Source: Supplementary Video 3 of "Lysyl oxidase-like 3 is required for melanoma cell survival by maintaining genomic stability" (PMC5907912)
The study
The authors lower or raise the level of LOXL3 in human melanoma cell lines and melanocytes and test what this does to the cells. For live imaging they use A375P melanoma cells carrying lentiviral shRNAs.

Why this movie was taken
It shows A375P cells transduced with the second of two LOXL3-targeting shRNAs (shL3#2). The same vector expresses histone H2B-GFP (green), which labels chromatin; the grey image is transmitted light. Control cells, filmed separately, carry a scrambled shRNA and red H2B-RFP. Cells were held at G1/S with 2.5 mM thymidine for 20 h, then released into fresh medium. Single panel, 40x objective, images every 5 min; filming began 4 or 5 h after release (the paper gives both) and analysis covered up to 48 h. No clock is printed, and many frames in the file are repeats, so the time per file frame is uncertain. Scale bar 20 µm.

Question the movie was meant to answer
How do cells with LOXL3 knocked down behave over time after release from the G1/S block, compared with control cells?

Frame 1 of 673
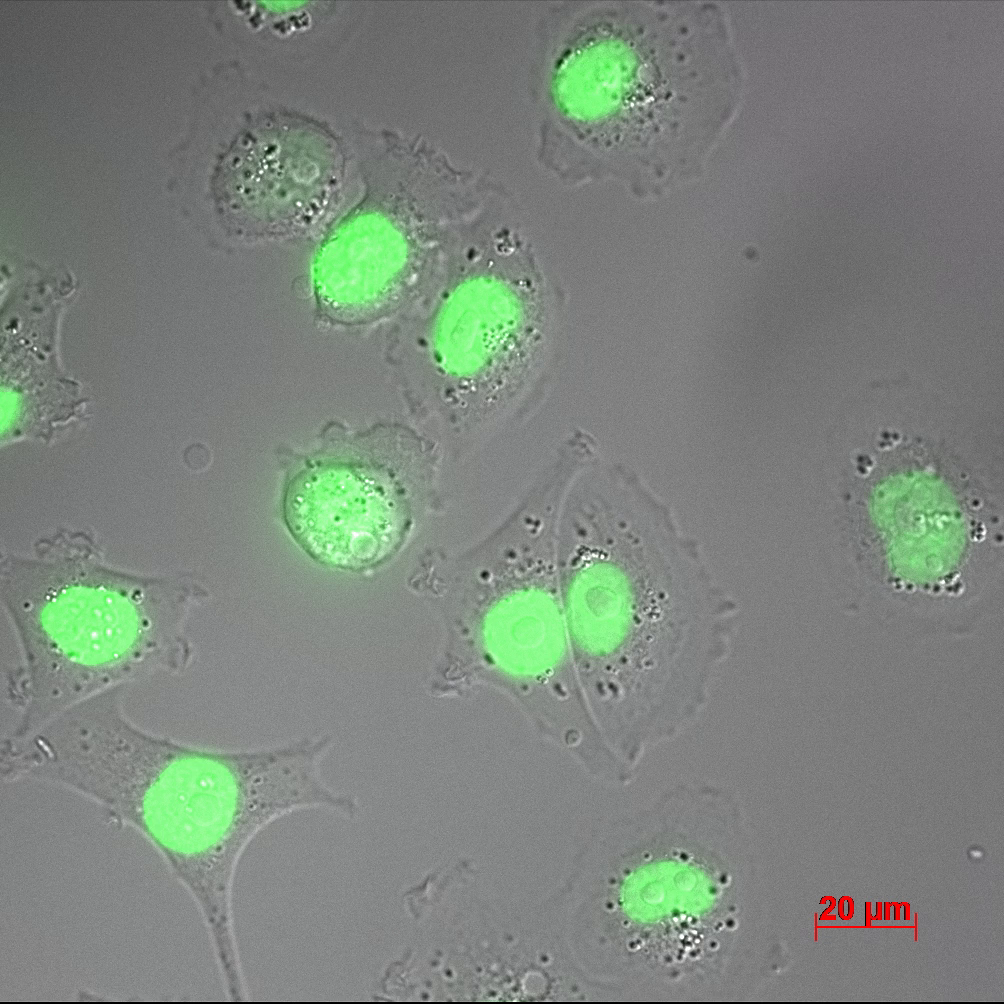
These are A375P melanoma cells in which an shRNA lowers LOXL3, a lysyl oxidase family enzyme best known for oxidising lysines in matrix proteins, though roles inside the cell have also been reported. Excess thymidine starves cells of dCTP and stalls DNA replication; washing it out lets them finish S phase, pass through G2 and divide roughly together. H2B-GFP sits in nucleosomes, so it will report when chromatin condenses, whether chromosomes align and separate, and what nuclei the daughters inherit. The test is whether cells short of LOXL3 make that passage normally.

At the start, the clearly visible cells look to be in interphase: H2B fills smooth-edged nuclei, nucleoli show as rounded bodies within several of them, and no chromosomes are condensed into a plate. That fits S or G2 a few hours after release, although H2B cannot tell these apart. Most cells are adherent and spread, with thin, ruffled margins and vesicles or granules around the nucleus. One cell near the centre is more compact and thicker, perhaps rounding before mitosis or simply poorly spread. Two cells press together along a straight border, possibly sisters. One nucleus carries little H2B-GFP, probably reflecting uneven vector expression, so knockdown may vary too.

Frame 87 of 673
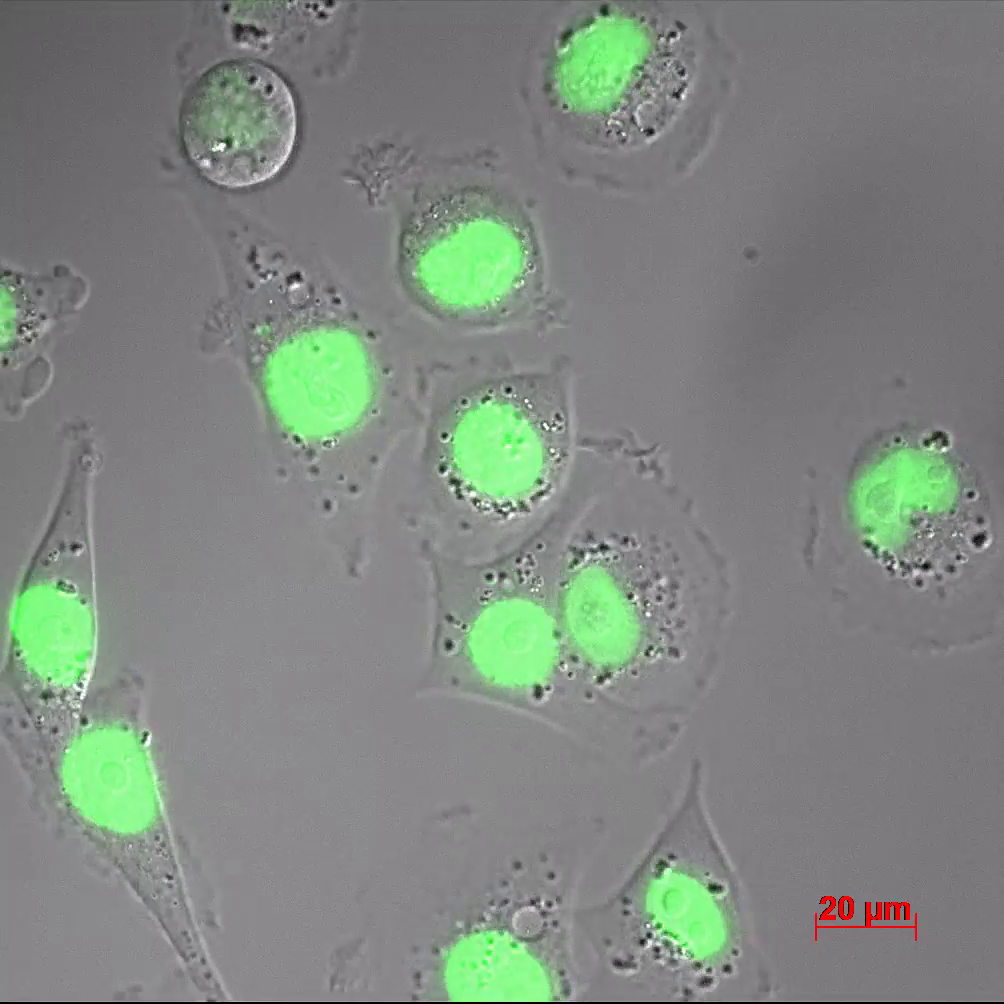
One cell enters mitosis, while the others remain in interphase. The cell with little H2B-GFP stayed flat until shortly before the current frame; then its nuclear outline and nucleoli vanished, its chromatin condensed, and over the next few images it drew in its margins and became a smooth sphere. In mitosis, adhesions disassemble and cortical actomyosin tightens while osmotic pressure rises, giving the spindle room. A short bar of chromatin formed at first, with other clumps lying off it, and has now given way to a patchy mass. This fits prometaphase with incomplete alignment, though a forming plate that has tilted toward us would look similar.

The compact central cell did the opposite: it spread and elongated as its nucleus flattened into view, so it was poorly spread rather than rounding for division. The other cells crawl and reshape, so adhesion and cytoskeletal remodelling continue under the knockdown. At the right, a nucleus's shallow cleft has deepened and travelled from its left side over the top to its lower right, with vesicles packed in it; the nucleus is probably rotating, with the centrosome and its microtubules perhaps lying in the cleft. With one mitosis so far, entry is not tightly synchronous here, but without the control this cannot be called a delay.

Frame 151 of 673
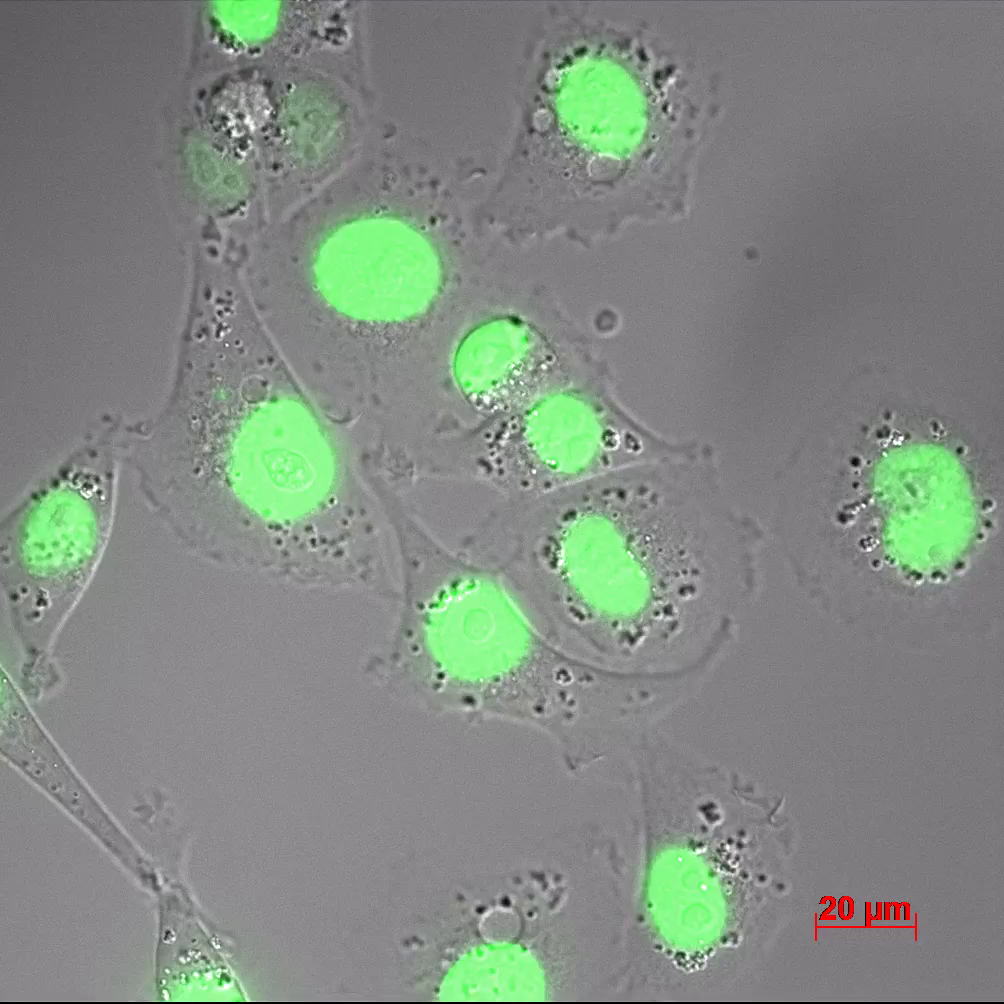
Two cells have now completed division, so loss of LOXL3 does not stop every cell getting through mitosis here. The sphere with little H2B-GFP gathered its chromatin into a narrow plate, held it while the plate tilted, and then split. From condensation to cleavage it took about 17 distinct images, against about four for a brighter central cell, which formed a broad oblique band and split, and two to four for dividing cells checked in the separately filmed scrambled control. A spindle checkpoint holding anaphase until chromosomes attach would explain the wait, but one slow cell cannot show that. It leaves two faint daughter nuclei with nucleoli, so their envelopes have probably reformed. A granular body without H2B-GFP bulged from one daughter just after cleavage and now sits between them, probably a cytoplasmic fragment from an irregular cytokinesis.

The central daughters are re-adhering unequally, one flattening ahead of its sister; their similar nuclei suggest a grossly even chromatin split, though small missegregations would be missed.

Elsewhere cells keep migrating: two elongated neighbours overlapped and moved apart without dividing. The notched nucleus's cleft became shallower as it moved through the lower side to the left, so the indentation is at least partly reversible.

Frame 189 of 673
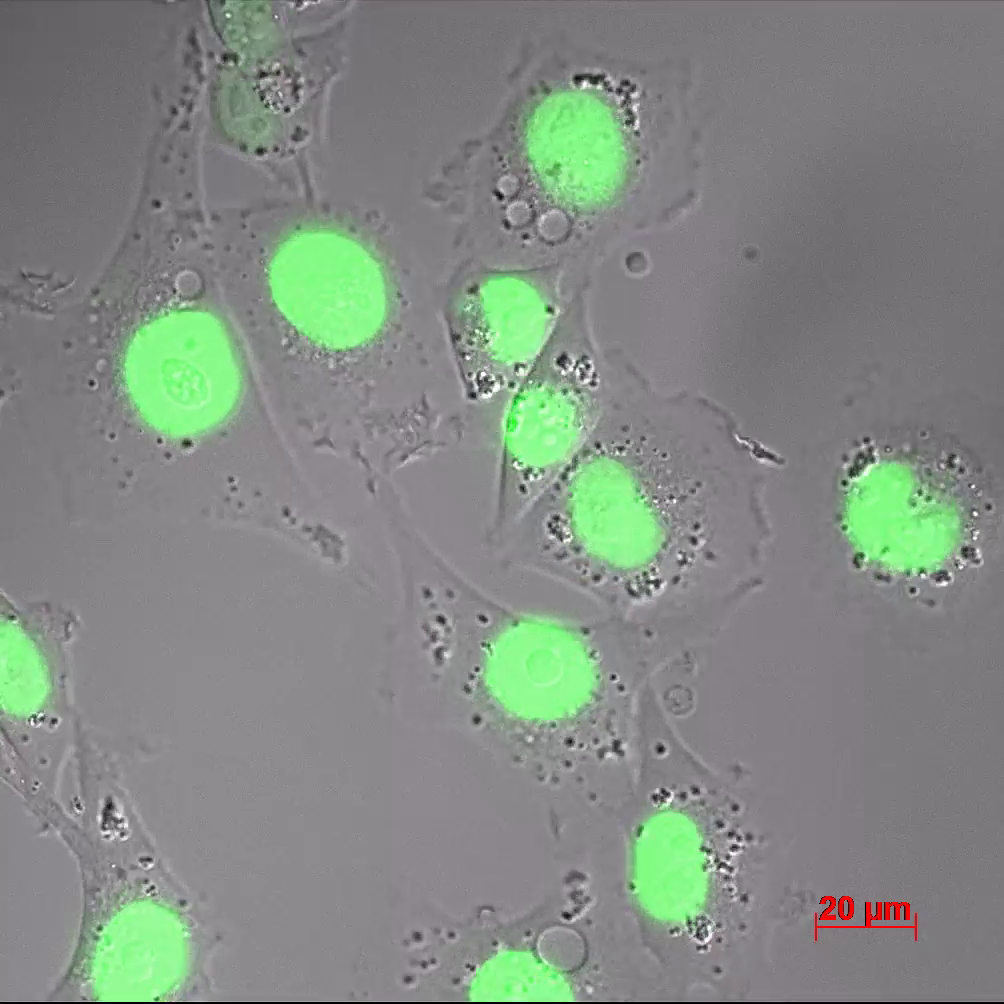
The two central daughters have settled into G1, so this division produced two cells that can re-attach and rebuild a nucleus despite the knockdown. The sister that lagged has caught up: both went from compact and rounded to angular, then drawn out into points as adhesions presumably reformed and took tension. Each keeps one main nucleus, and the lower one shows several round nucleoli, which fits rRNA transcription restarting after mitosis. They still touch, and whether they have fully abscised cannot be seen.

The granular body beside the faint daughters lifts off as a rounded sphere without H2B-GFP and leaves the field, so it was a separate anucleate fragment rather than part of either daughter. The daughters stay close together, each with its own nucleus.

No other cell visibly enters mitosis. The large neighbouring nuclei, about 25 µm long against roughly 16 µm in the lower daughter, stay uncondensed, so they could be in G2, unusually flattened or already polyploid; H2B alone cannot decide.

The right-hand nucleus's cleft moves from the left over the top to the upper right and is distinct again, so the nucleus is probably rotating rather than being indented anew. Clear vacuoles, perhaps macropinosomes, have accumulated in the upper cell.

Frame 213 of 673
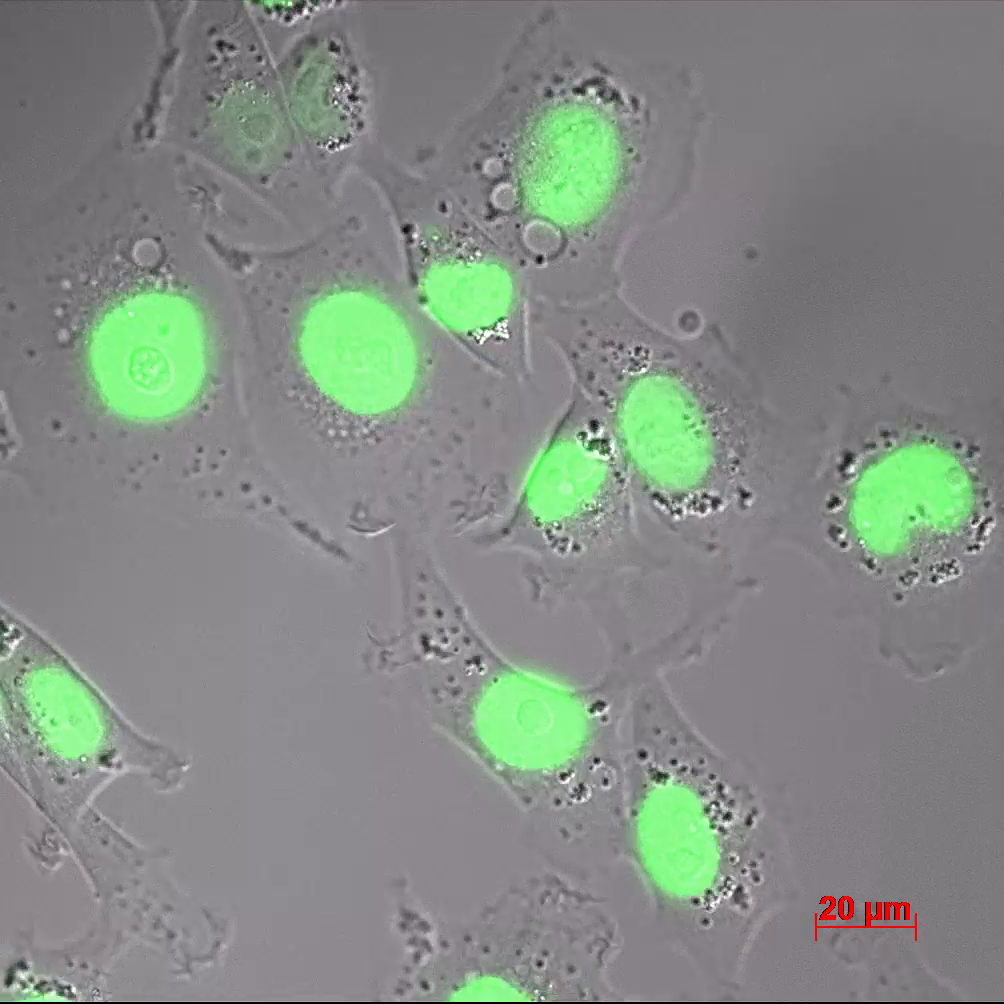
The central sisters are now moving apart as separate G1 cells. Their nuclei go from about 22 to 41 µm apart, with no H2B-GFP bridge visible between them, and the cells look independently motile, so abscission has probably finished, though a thin tether could escape transmitted light. This division therefore gave two viable, migrating daughters despite the knockdown.

The faint daughters have also spread and now lie side by side, each with its own nucleus and a cell border visible between them, so that slow division too gave two separate cells. Granules packed against one of the nuclei are its own perinuclear vesicles, presumably gathered around its centrosome and Golgi.

The cleft in the right-hand nucleus travels gradually around to its lower side, continuing its rotation, which is probably driven by dynein and microtubules or by actin flow.

No other cell visibly rounds or condenses its chromatin. The large nuclei keep their nucleoli, so these cells remain in interphase, but whether they are arrested or merely slow is still unknown.

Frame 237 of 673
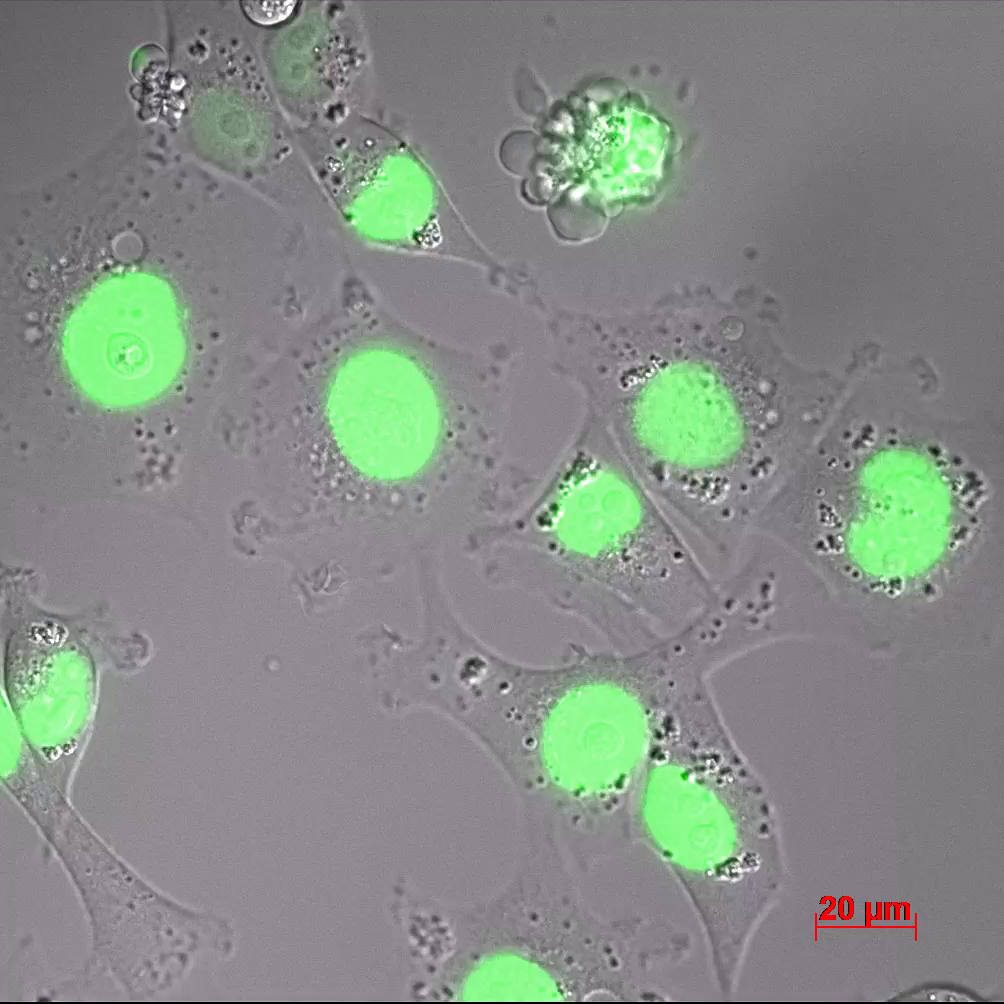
The vacuolated upper cell dies abruptly, probably by apoptosis, and apparently straight from interphase. It stays spread with a smooth-edged nucleus until just before the end, then loses its margins, contracts and throws out large blebs, while its H2B-GFP becomes clumped and patchy. In apoptosis, caspases activate ROCK1 and actomyosin drives blebbing; without a caspase or membrane-integrity marker, another form of death remains possible. Its vacuoles may have been an early stress sign. A blebbed body carrying H2B-GFP also appears beside the faint daughters, perhaps from another dying cell. Whether LOXL3 loss caused this, rather than thymidine or imaging stress, needs the control.

The central sisters are now about 75 µm apart. The upper one carries a small H2B-GFP spot outside its main nucleus for most of the interval, so my "grossly even" split needs qualifying: this could be a micronucleus from missegregation, or engulfed debris.

The right-hand nucleus's cleft continues round to its left side, further supporting rotation. No new mitosis is visible.

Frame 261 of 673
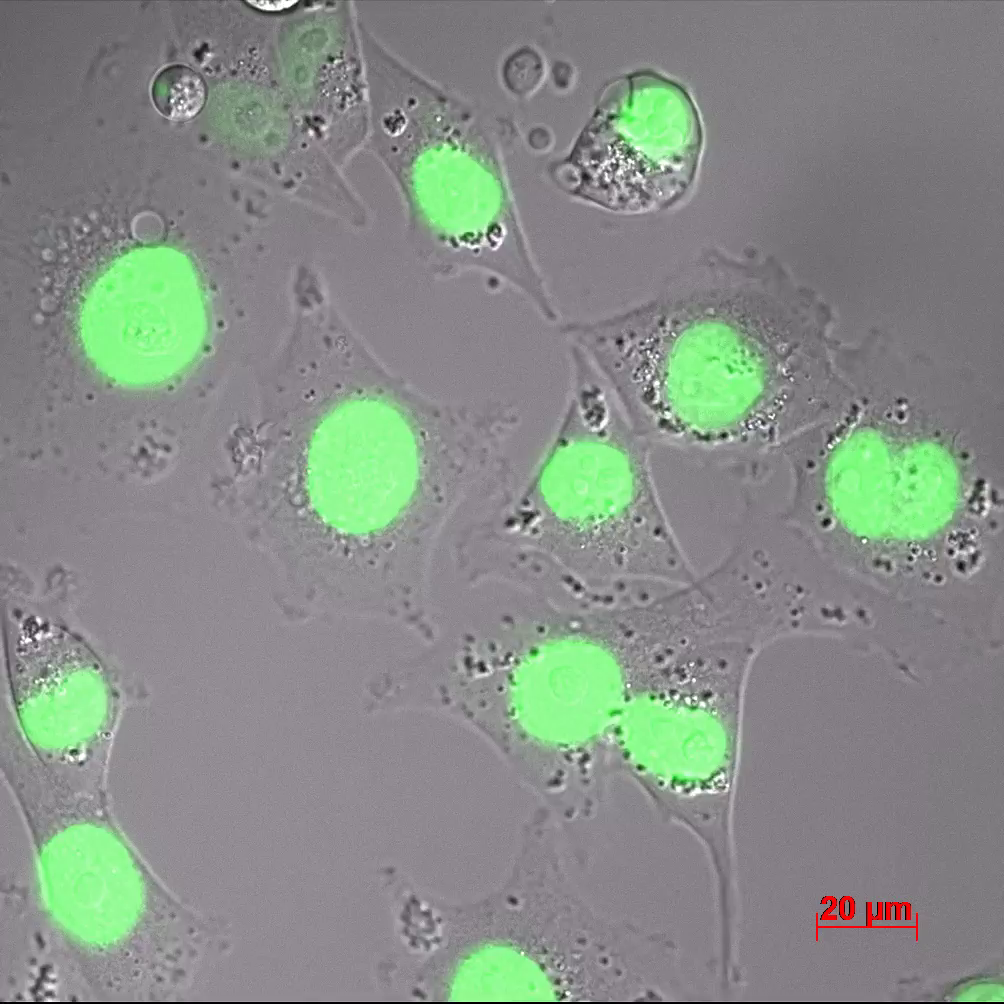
The dying upper cell stops blebbing and settles into one smooth, distended sac. While it blebs, its H2B-GFP gathers into a single large lobe away from the granular organelles, partly mixes back and then gathers again, and some bleb-sized bodies break away. It never re-spreads, so recovery is unlikely. The swelling and flat look could mean the membrane is starting to fail, as in secondary necrosis of an uncleared apoptotic cell, but the sac keeps its H2B-GFP, so rupture is not shown. The body beside the faint daughters also goes from a blebbed cluster to a smooth sphere with H2B-GFP at one pole; at only about 10 µm wide it is probably an apoptotic fragment of another cell. Neither shows why death began.

At the lower left, a nucleus slides some 30 µm into a process its cell had already extended, as expected when actomyosin or microtubule motors pull the nucleus after the leading edge. The knockdown thus leaves migration possible. The right-hand nucleus's cleft continues round to its top and now nearly splits it into two lobes; they still look joined, so this is not division.

The upper sister shows no clear extranuclear H2B-GFP spot now, leaving the micronucleus unconfirmed. No cell enters mitosis.

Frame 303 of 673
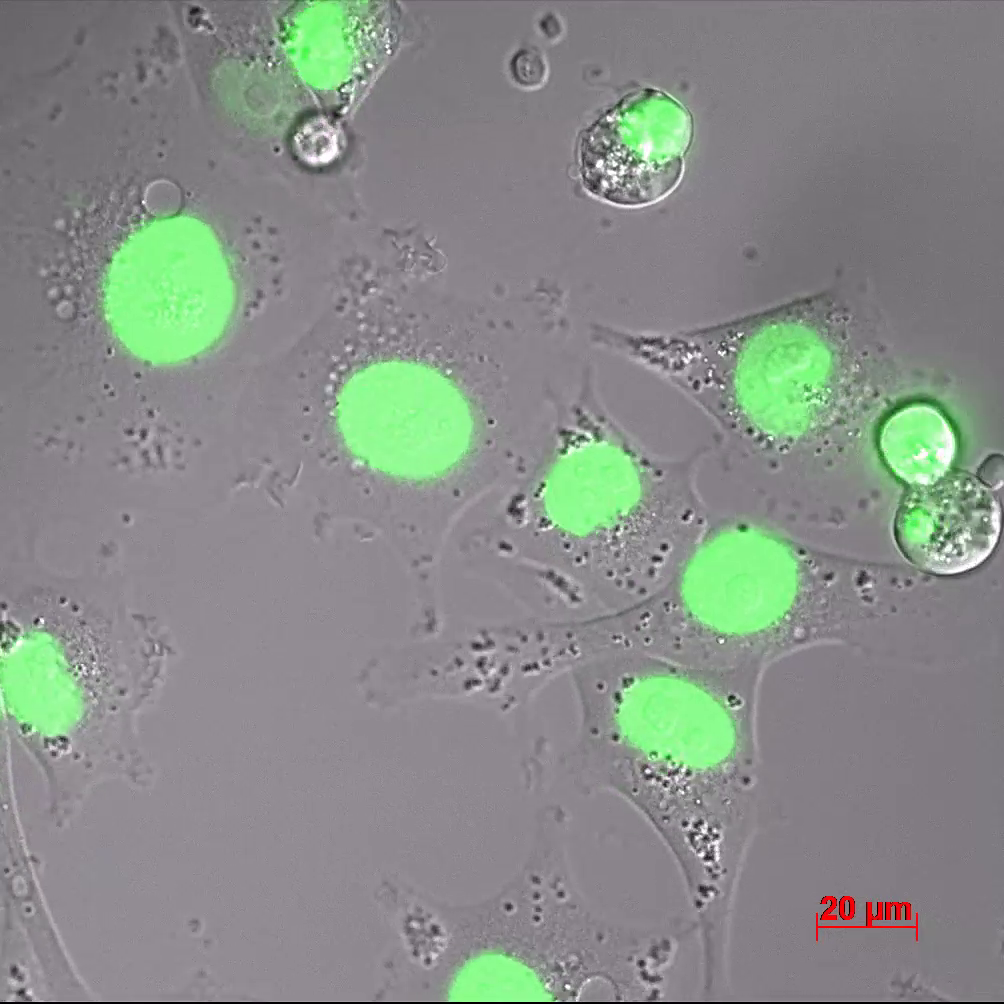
The right-hand cell with the cleft nucleus now dies, the second death watched from its start, and again with no mitosis seen first. Its cleft turns about a quarter circle while the cell is still spread, and its nucleus has lengthened to nearly 30 µm. The cell then detaches abruptly, blebs over its whole surface and sorts itself into two touching bodies: a bright sphere holds most of the H2B-GFP and a granular body holds a small piece. The first dying cell sorted its contents in the same way; caspase-driven breakdown of the nucleus and cortical contraction could do this, and whether the bodies have separated cannot be seen. The lobed nucleus could reflect earlier failed division, accumulated damage or simple distortion; its history was not filmed.

The upper corpse becomes more compact and keeps its H2B-GFP, so its membrane may still be holding. Among survivors, the two lower neighbours with touching nuclei separate, with a cell edge between them, so they are two overlapping cells rather than a binucleate one. The upper sister migrates to the faint daughters and again carries a small H2B-GFP spot outside its nucleus in many of these images, which favours a micronucleus over passing debris. No cell enters mitosis, so deaths are accumulating without new divisions in this field.

